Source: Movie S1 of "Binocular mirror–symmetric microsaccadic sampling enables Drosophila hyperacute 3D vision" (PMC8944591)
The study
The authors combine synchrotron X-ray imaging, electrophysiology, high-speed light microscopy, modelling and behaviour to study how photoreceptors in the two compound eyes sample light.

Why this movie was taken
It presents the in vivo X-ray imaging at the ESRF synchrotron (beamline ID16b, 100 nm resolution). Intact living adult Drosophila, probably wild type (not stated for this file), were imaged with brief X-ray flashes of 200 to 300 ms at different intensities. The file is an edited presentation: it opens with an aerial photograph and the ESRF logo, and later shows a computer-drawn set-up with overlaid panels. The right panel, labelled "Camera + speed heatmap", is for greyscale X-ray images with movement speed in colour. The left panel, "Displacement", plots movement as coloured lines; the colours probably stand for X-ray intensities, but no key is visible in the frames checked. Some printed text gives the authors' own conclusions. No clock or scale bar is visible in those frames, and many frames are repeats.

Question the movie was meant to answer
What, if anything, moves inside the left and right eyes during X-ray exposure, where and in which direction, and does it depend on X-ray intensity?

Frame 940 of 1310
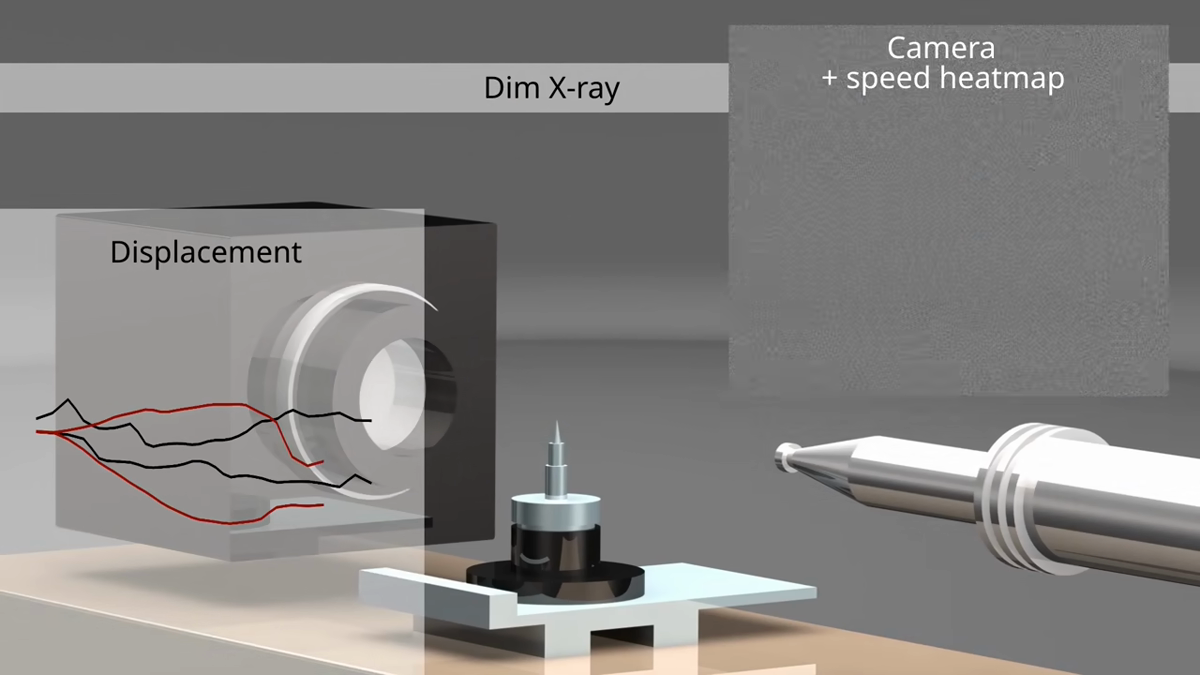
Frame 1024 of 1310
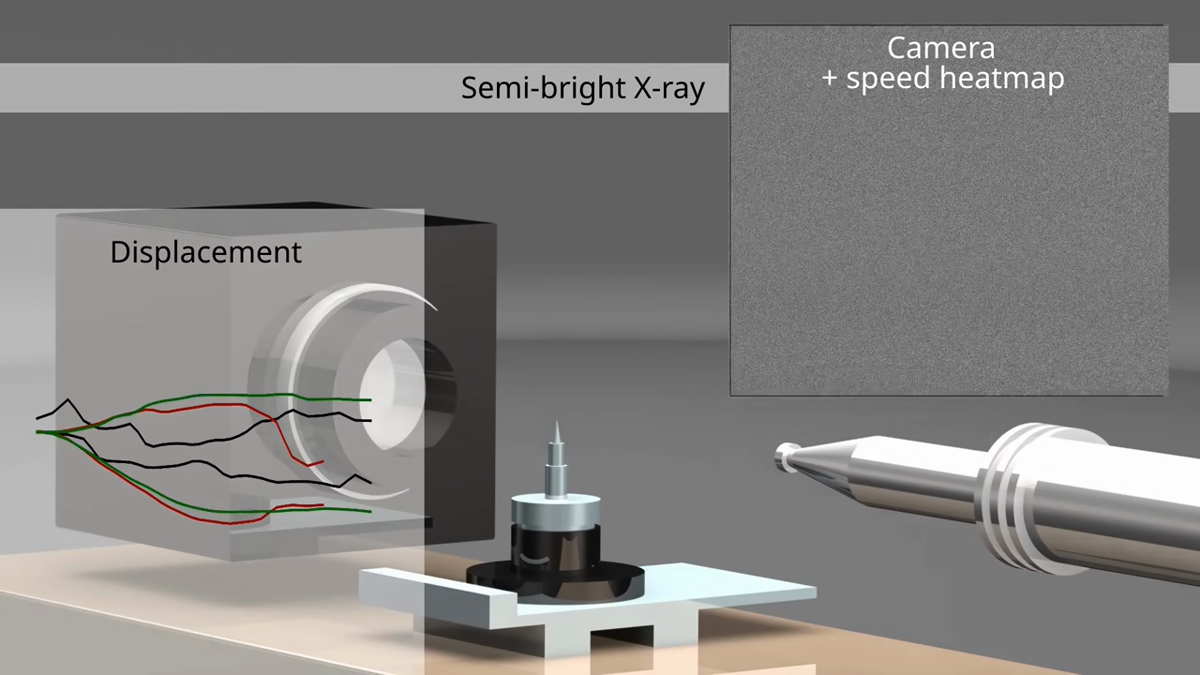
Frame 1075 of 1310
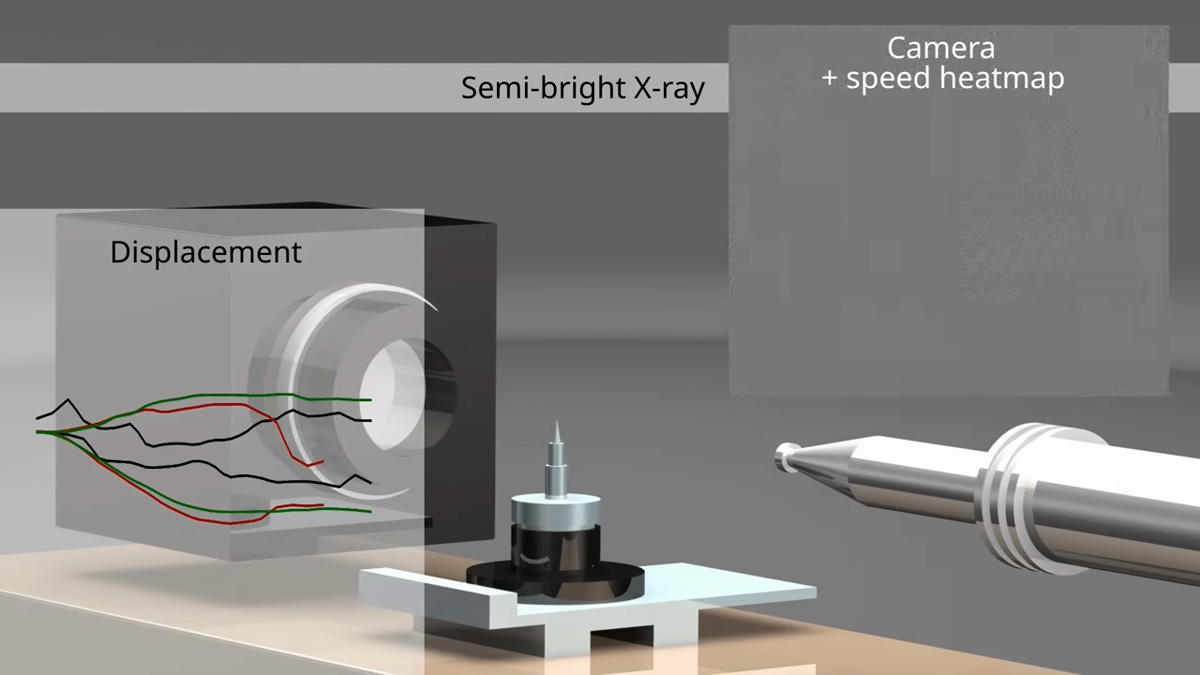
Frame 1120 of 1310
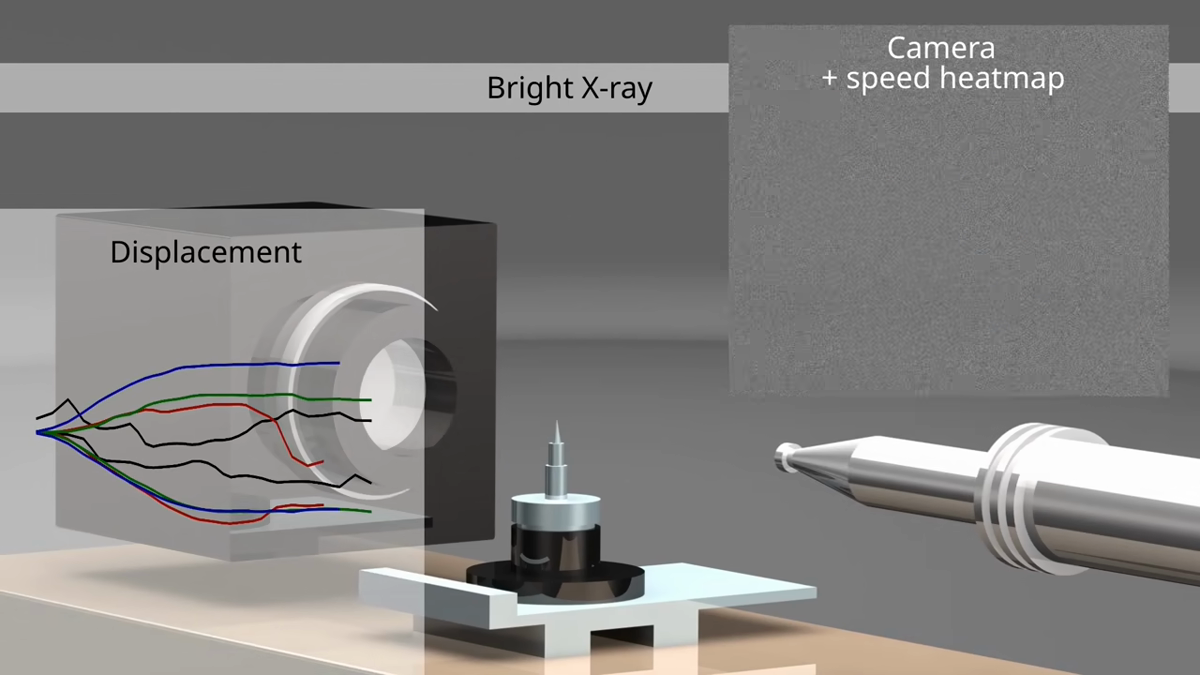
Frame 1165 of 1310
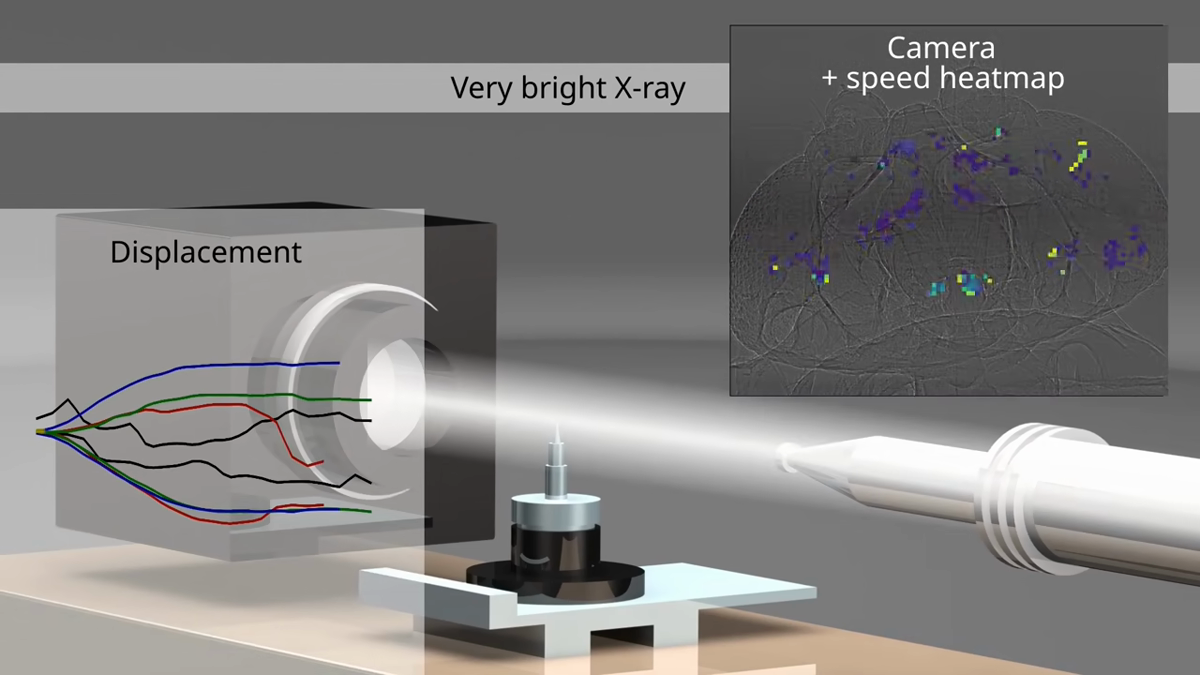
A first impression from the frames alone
As one eye's shift grows with intensity, the other's slightly shrinks, suggesting a shared shift hidden under the mirror-image movement. Seen: judged by eye against the common origin, the weaker average rises from dim through semi-bright to bright by more than twofold, while the stronger one falls slightly at each step, by roughly a fifth from dim peak to very bright. Inference: splitting each pair into an opposite part and a shared part gives a modestly growing opposite part plus a shared shift that is large under dim and semi-bright and small later. The earlier reading of one eye being recruited is then not the only option: internal tissue shifting sideways together, or unequal tracking points, could produce the same pattern. The notes found too little cuticle movement for whole-head drift, so a shared shift would have to lie inside the head.

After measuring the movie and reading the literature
Two fly eyes show unequal movement with brightness
In one X-rayed fly, one retina moved more as the flashes brightened while the other moved about the same or slightly less, but the images do not show the whole inside of the head sliding sideways, and the paper's own figure already plots the difference.

What could not be tested comes first: this is apparently one fly, one flash per intensity, in intensifying order, in compressed video, with no raw frames or dark-gap timing. The cause of the effect is therefore untested.

Flies' photoreceptors twitch when light reaches them. Here X-rays drive both retinas at once, and the two eyes' shifts are drawn in opposite directions. The first reader saw one eye's average grow with intensity while the other's shrank, and proposed a hidden sideways shift common to both.

The pattern is present in the drawn averages. Peaks from dim to very bright are 27, 37.5, 69, 65.5 px for the weaker eye and 91.5, 80.5, 80.5, 73.5 px for the stronger. The fall is 20% overall, in 2 of 3 steps. Part of it is tracking: a few traces that jump or stay near zero drag the weaker average down, and about three large-shift traces pull the stronger one out. Coarse medians give a rise of 1.6-1.7x rather than 2.6x, and a stronger eye of 74, 66, 68, 63.

In the X-ray images, the image-right retina moves 0.37, 0.42, 0.70, 0.79 px, and the image-left 0.76, 0.60, 0.55, 0.65 px. The growth on one side is firm. The left decline is not, because left values change with the start frame (very bright 0.65 or 0.30).

A shared sideways shift is not supported. In 4 of 4 flashes the deep retinas move in opposite lateral directions while central brain and cuticle move sideways by 0.04 px or less; an injected 0.16 px shift was recovered. Against this, smaller brain regions showed lateral values up to 0.13 px in dim and 0.23 px in one bright pair, and a mirrored analysis gave a shared term of 0.13-0.23 px at two of three assumed head tilts. I put absence of a bulk lateral shift at 80%.

The best remaining reading, inferred, is unequal and partly saturated contractions seen through different projections and tracking windows. Incomplete relaxation between flashes was considered. Both eyes start the 3 later flashes further outward than the first, but the head also changed pose, the brain's start shifted more than the dim flash could explain, and the left eye mostly recovered afterwards. It is left at 15%.

The paper already plots the asymmetry in Fig. 1D while its text says motion increased broadly until saturating. Which side grows does not match my pixels and is unresolved. Movie S2 has no left/right comparison. The nearest opened work besides the source, PMC8894348, does not address it in the passages read. This is a real but already plotted feature, with the proposed cause not supported.

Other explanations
1. Shared internal lateral shift (first reader). Against: central brain and cuticle at most 0.04 px laterally in 4 of 4 flashes. For: the small back- and left-brain values and the tilt-dependent term listed above. About 10%; not excluded for small local regions.
2. Whole-head drift within a flash: cuticle at most 0.04 px in 4 of 4. About 2%. Between the dim flash and later ones the occiput did move about 0.3 px, so pose changed between flashes.
3. Unequal tracking windows or failures: shown to inflate the rise, but independent regions still give about 2x growth on the right. Contributory 90%, sole cause 15%.
4. Projection through head tilt: the authors say tilt lowers observed motion sinusoidally. Fixed tilt explains unequal size, not different trends; the pose change between dim and semi-bright could alter it. Contributory 50%.
5. Left-right difference in sensitivity or saturation: fits right growing and left flat; cannot be separated from flash order. About 40%.
6. Carry-over of incomplete relaxation: both retinas start all 3 later flashes displaced outward relative to the dim start. Mostly against, see novel case. About 15%.
7. Directionless magnitudes: the SI defines sqrt(X2+Y2), but the dim upper average crosses zero, so these traces are signed; rejected for this plot.

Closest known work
Nearest: PMC8944591 (opened; source). Fig. 1D already plots the asymmetry. What is left as new is only the negative test: central brain and cuticle show no matching lateral shift in the movie's frames. PMC8894348 (opened at passages): deep-pseudopupil mapping of local microsaccades, mirror-symmetric between eyes; no two-eye X-ray intensity series, and no eye-to-eye amplitude asymmetry in the passages read. PMC5584993 (abstract opening only, not opened): single-photoreceptor and ommatidium microsaccades. Searches gave nothing on unequal left/right microsaccade size; five searches are not a proof of absence.

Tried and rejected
Fig. 1E box regions gave weak, inconsistent flow and were not used. Single-step Lucas-Kanade understated some shifts, so the iterated version was used. Start frames 982, 988, 1081, 1165 and 1171 gave different left-eye values, through overlay masking or an already-moving retina; they are reported as a limit. Mirrored decomposition on the large panel depends on midline tilt. The three large-panel loops give near-identical flow and were not counted as repeats. My earlier stronger wording for carry-over between flashes was withdrawn after rechecking a check.

